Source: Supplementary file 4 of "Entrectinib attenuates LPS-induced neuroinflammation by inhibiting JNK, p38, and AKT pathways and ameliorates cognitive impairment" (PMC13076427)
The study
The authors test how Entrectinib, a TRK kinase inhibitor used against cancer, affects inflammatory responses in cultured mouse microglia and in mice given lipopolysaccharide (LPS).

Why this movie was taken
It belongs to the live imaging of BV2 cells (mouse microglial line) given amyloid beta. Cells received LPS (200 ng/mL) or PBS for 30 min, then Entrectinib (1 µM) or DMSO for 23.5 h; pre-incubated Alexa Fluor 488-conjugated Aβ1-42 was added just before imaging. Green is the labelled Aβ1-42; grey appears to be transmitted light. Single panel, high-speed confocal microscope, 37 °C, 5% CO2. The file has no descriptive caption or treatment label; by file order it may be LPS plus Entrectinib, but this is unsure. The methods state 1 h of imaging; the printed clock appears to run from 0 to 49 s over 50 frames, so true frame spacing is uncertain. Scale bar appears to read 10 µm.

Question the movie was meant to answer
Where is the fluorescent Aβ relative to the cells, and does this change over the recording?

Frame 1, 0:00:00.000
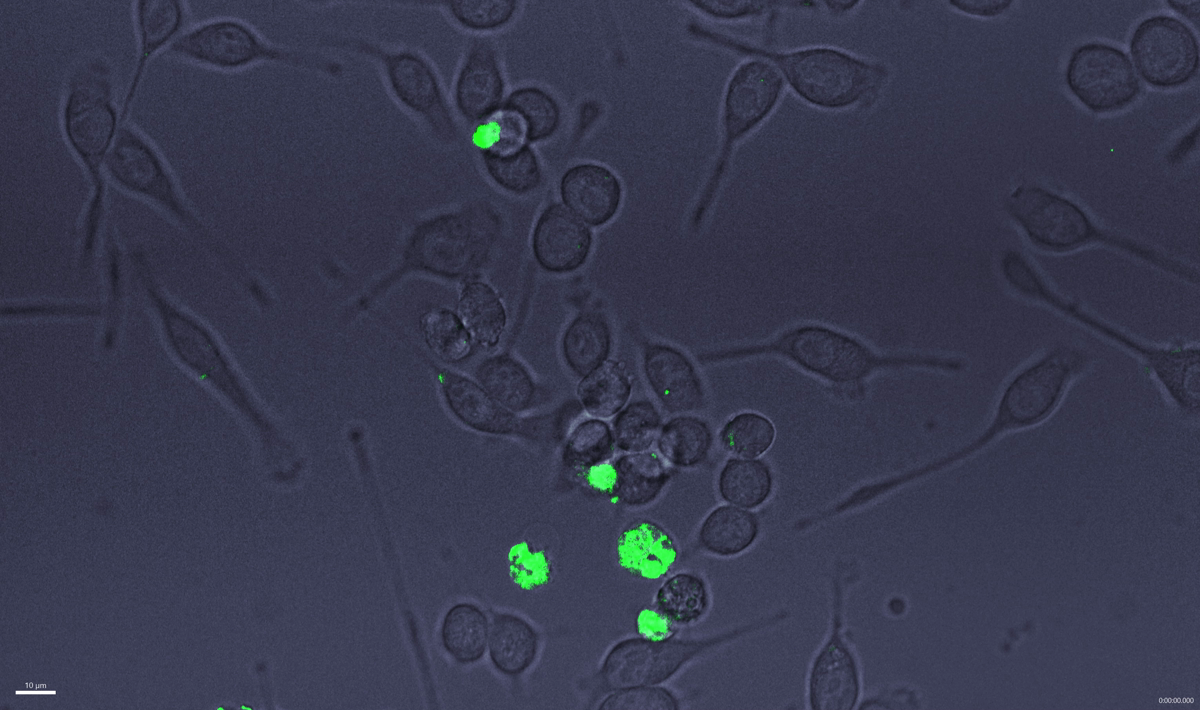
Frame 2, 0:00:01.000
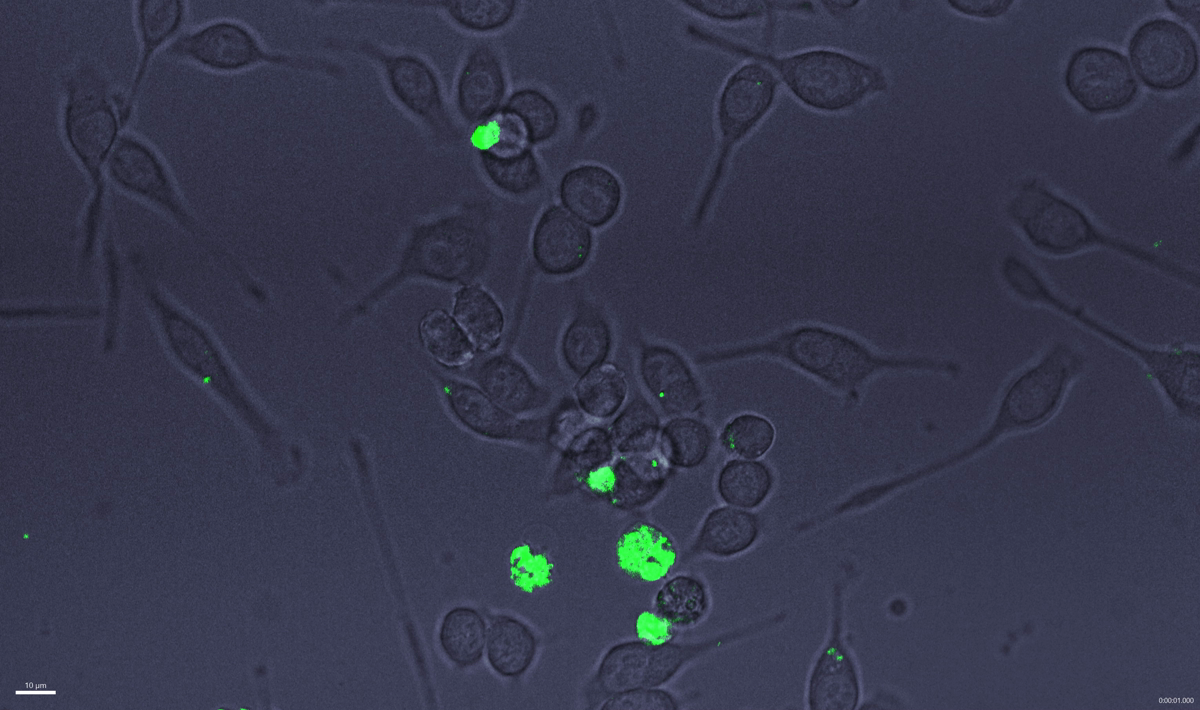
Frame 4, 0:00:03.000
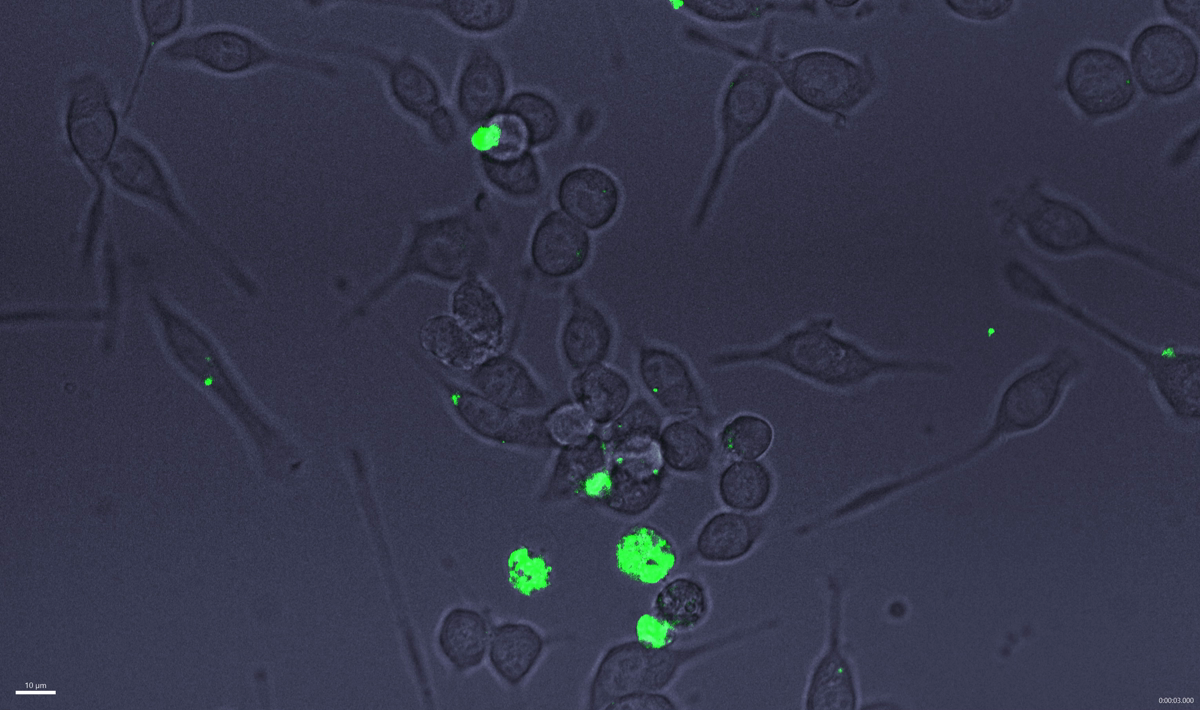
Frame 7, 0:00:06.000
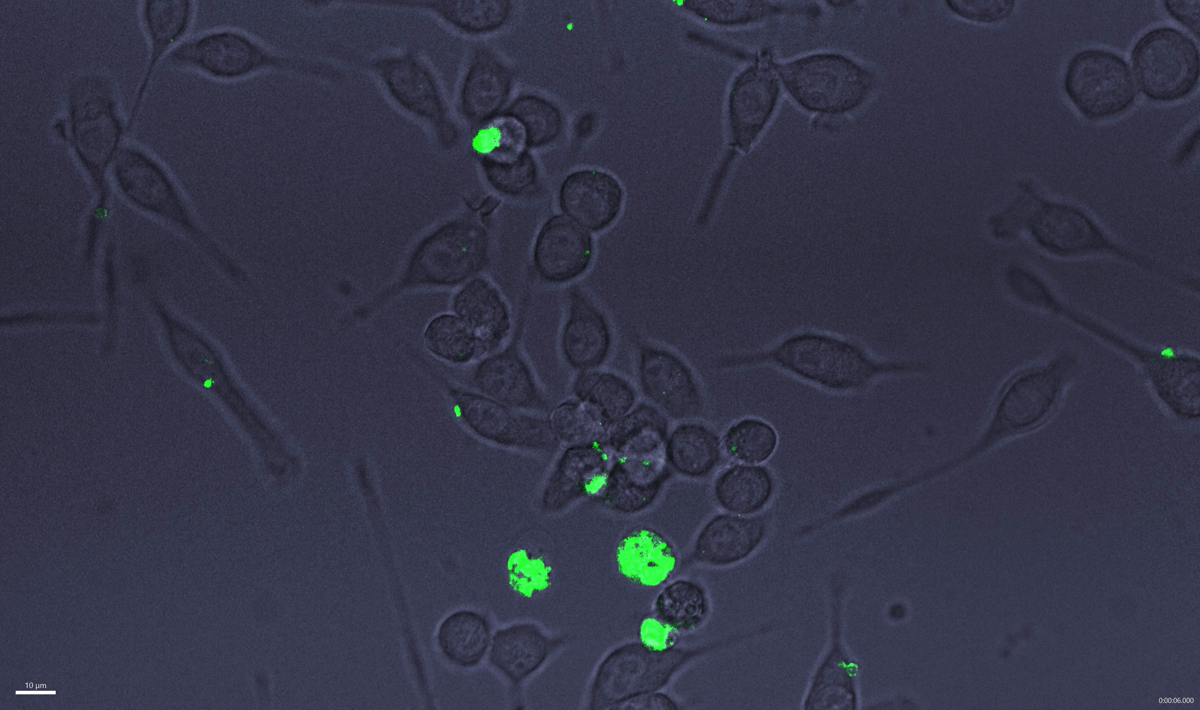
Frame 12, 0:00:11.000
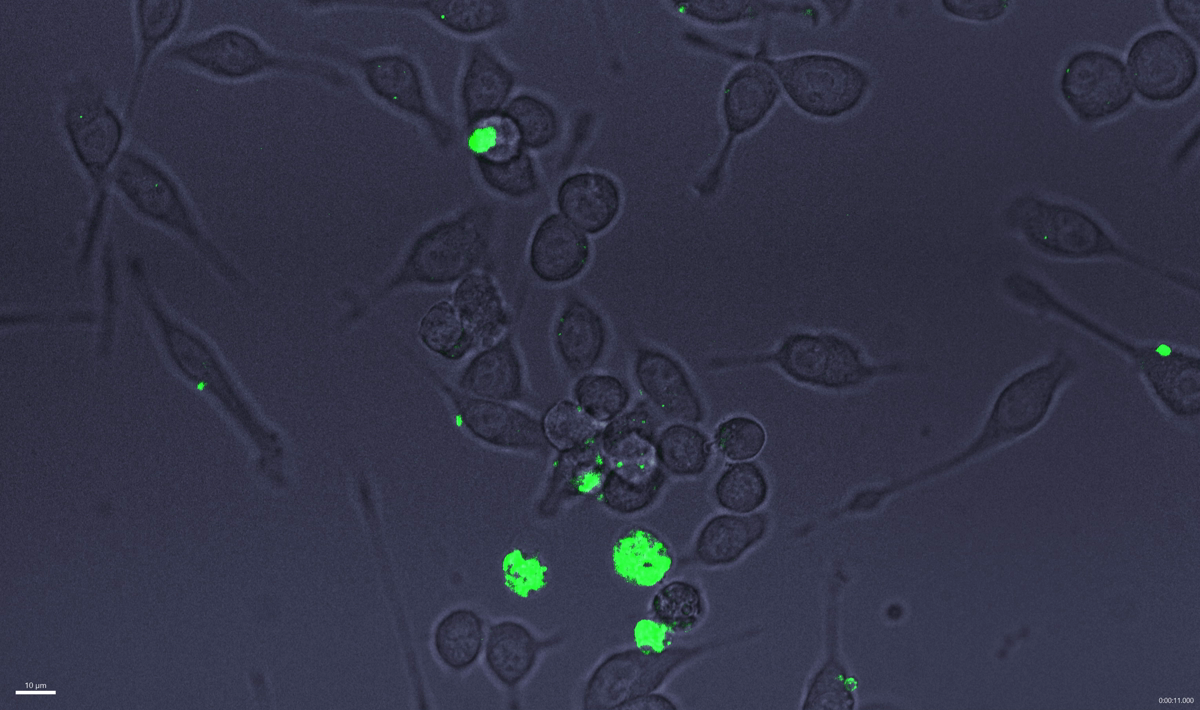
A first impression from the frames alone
Most large Aβ deposits coincide with or touch refractile, granular or rounded bodies, as if Aβ coats dying cells and debris. Seen: the top deposit stays on a bright refractile cell. Another abuts a granular vacuolated cell and overlies a bright crescent around frames 27-34. The third travels with a refractile mass. A small ring of Aβ outlines a 3-4 µm body on the lower spindle cell. The larger patchy deposit is round and cell-sized, and a faint round outline may surround the smaller one. Inference: exposed phosphatidylserine, permeable membranes or released contents may capture Aβ, so the bright deposits may be mainly coated corpses and not pure aggregates or heavily fed phagocytes. That would change how total green area per field is read as uptake.

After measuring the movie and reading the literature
Ruptured dead microglia soak up labelled amyloid beta
Most large bright amyloid patches lie on dead-looking cells or cell fragments, and in one movie three such bodies took up the label around the moment they visibly collapsed, so total green signal is not the same as amyloid eaten by living microglia.

What was not testable comes first: no death marker, nuclear stain, z-stack or cell-free control was recorded, so death and binding site are inferred from shape.

The movie was meant to show microglia taking up fluorescent Aβ. Live cells gain small puncta, but a few large saturated objects hold most green area. In the main movie all five initial objects overlap or touch a refractile, granular or rounded body. Frame averages show a clear balloon on one, a shape typical of membrane failure (established knowledge). Across three movies, 14 of 19 persistent large regions lie on such bodies, 3 are ambiguous, and 2 are material on live cells.

The strongest evidence is from MOESM3. A vacuolated round cell stayed essentially unlabelled for 12 frames, even with an Aβ speck touching it. It collapsed at frame 13, was faintly green at frame 14, and brightened to the end. A dark sphere was labelled when it became mottled at frame 3. A third gained weak label just before its visible collapse. Six hand-picked dead-looking bodies that did not collapse, including a blebbing cell, stayed nearly unlabelled. This favours entry or binding after membrane failure over early phosphatidylserine capture, though it rests on three events in one movie.

Some results go the other way. Rim-versus-core brightness split two to two, so coating is not excluded. Only 7 of 19 regions brighten gradually. A granular dead-looking cell in the main movie labels weakly. No main-movie deposit was caught before labelling. Sharpness drifts in early frames, so focus may affect some sizes. The dye itself might drive binding, as reported for a cyanine-labelled peptide in PMC8110618.

Two labelled bodies appear to be taken up by live cells, one in MOESM3 and one in the main movie. One optical plane cannot prove enclosure.

For measurement, components of at least 200 px hold 69%, 46% and 85% of final green area in the main movie, MOESM2 and MOESM3. Totals are 10059, 8971 and 4125 px; without those components they are 3122, 4850 and 609, reversing the first two. This cut includes some non-corpse clumps, and with one field per movie no drug conclusion follows. Figure 4D-E uses fixed, washed cells and is not shown to be affected. The S8-S9 images could not be opened.

The paper passages read do not discuss this. It is a useful caution and a new case of a known kind of binding.

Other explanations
1. Preformed Aβ aggregates as the main source: about 12%. For: lumpy clumps #8 and #12; a lobed mass enters the main field near frame 13. Against: several bodies seen before or during filling.
2. Live cells that ate much Aβ: about 5%. Against: live cells gain separate puncta; one (#7) reached the census size by puncta alone.
3. Surface phosphatidylserine coating, the first reader's leading idea: about 20% as the main mechanism. Against: blebbing, uncollapsed bodies stay almost unlabelled, and no green is detected on the balloon. For, or at least not excluded: after alignment, 2 of 4 early bodies are brighter at the rim (30.8 v 21.9; 39.2 v 30.3 at frame 3) and 2 are brighter at the core (39.1 v 67.5; 41.4 v 105.1). The test is inconclusive; it gave the expected empty centre in a live-cell control.
4. Dye-driven binding to exposed proteins, compatible with the best explanation: about 25%, untested.
5. Focus change or display artefact alone: about 5%. Background green does not rise, but sharpness falls in frames 1-3, when two bodies gain label, and its correlation with body signal is mixed (-0.87 to +0.55). It may contribute to sizes but does not explain collapse with labelling.

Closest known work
Nearest opened: PMC8110618 (passages). A cyanine-labelled peptide binds dead cells independently of its receptor, attributed to intracellular proteins exposed on membrane failure. Same: labelled peptide marks cells that lost integrity. Different: other peptide and dye, tumour cells. Left as new: timing of Aβ labelling around visible collapse, in microglia within an uptake assay, and possible later engulfment.
PMC7288967 (passages): amylin permeabilises neurons. Different: there the amyloid is the cause; here cause of death is unknown.
PMC7290131 (passages): dead-cell exclusion dye used with Aβ oligomers; does not test corpse labelling in the passages read.
PMC6359565 (abstract only): Aβ42 with model membranes, some containing phosphatidylserine.
PMC12997214 (abstract only): microglia degrade large Aβ aggregates extracellularly.
From memory, not retrieved, leads only: Simakova and Arispe on phosphatidylserine and Aβ; Baik and colleagues on microglial death and plaques.

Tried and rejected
Withdrawn from the first version: the claim of no rim enrichment (aligned test split 2 to 2); a garbled area for the body near 66,268, which is 2, 23, 89, 177, 210 px at frames 1, 2, 3, 5, 10. The earlier growth figures covered six bodies picked because they grew; the 19-region census replaces them. A misplaced crop at 476,580 is discarded. One contrast crop (660,190) was off target and not counted. Radial averaging did not resolve the balloon rim. Texture SD is not used as proof. Contrast bodies were hand-picked and unblinded. No treatment comparison: one field per movie, labels uncertain. Ten searches found no direct report; they cover titles and abstracts only.

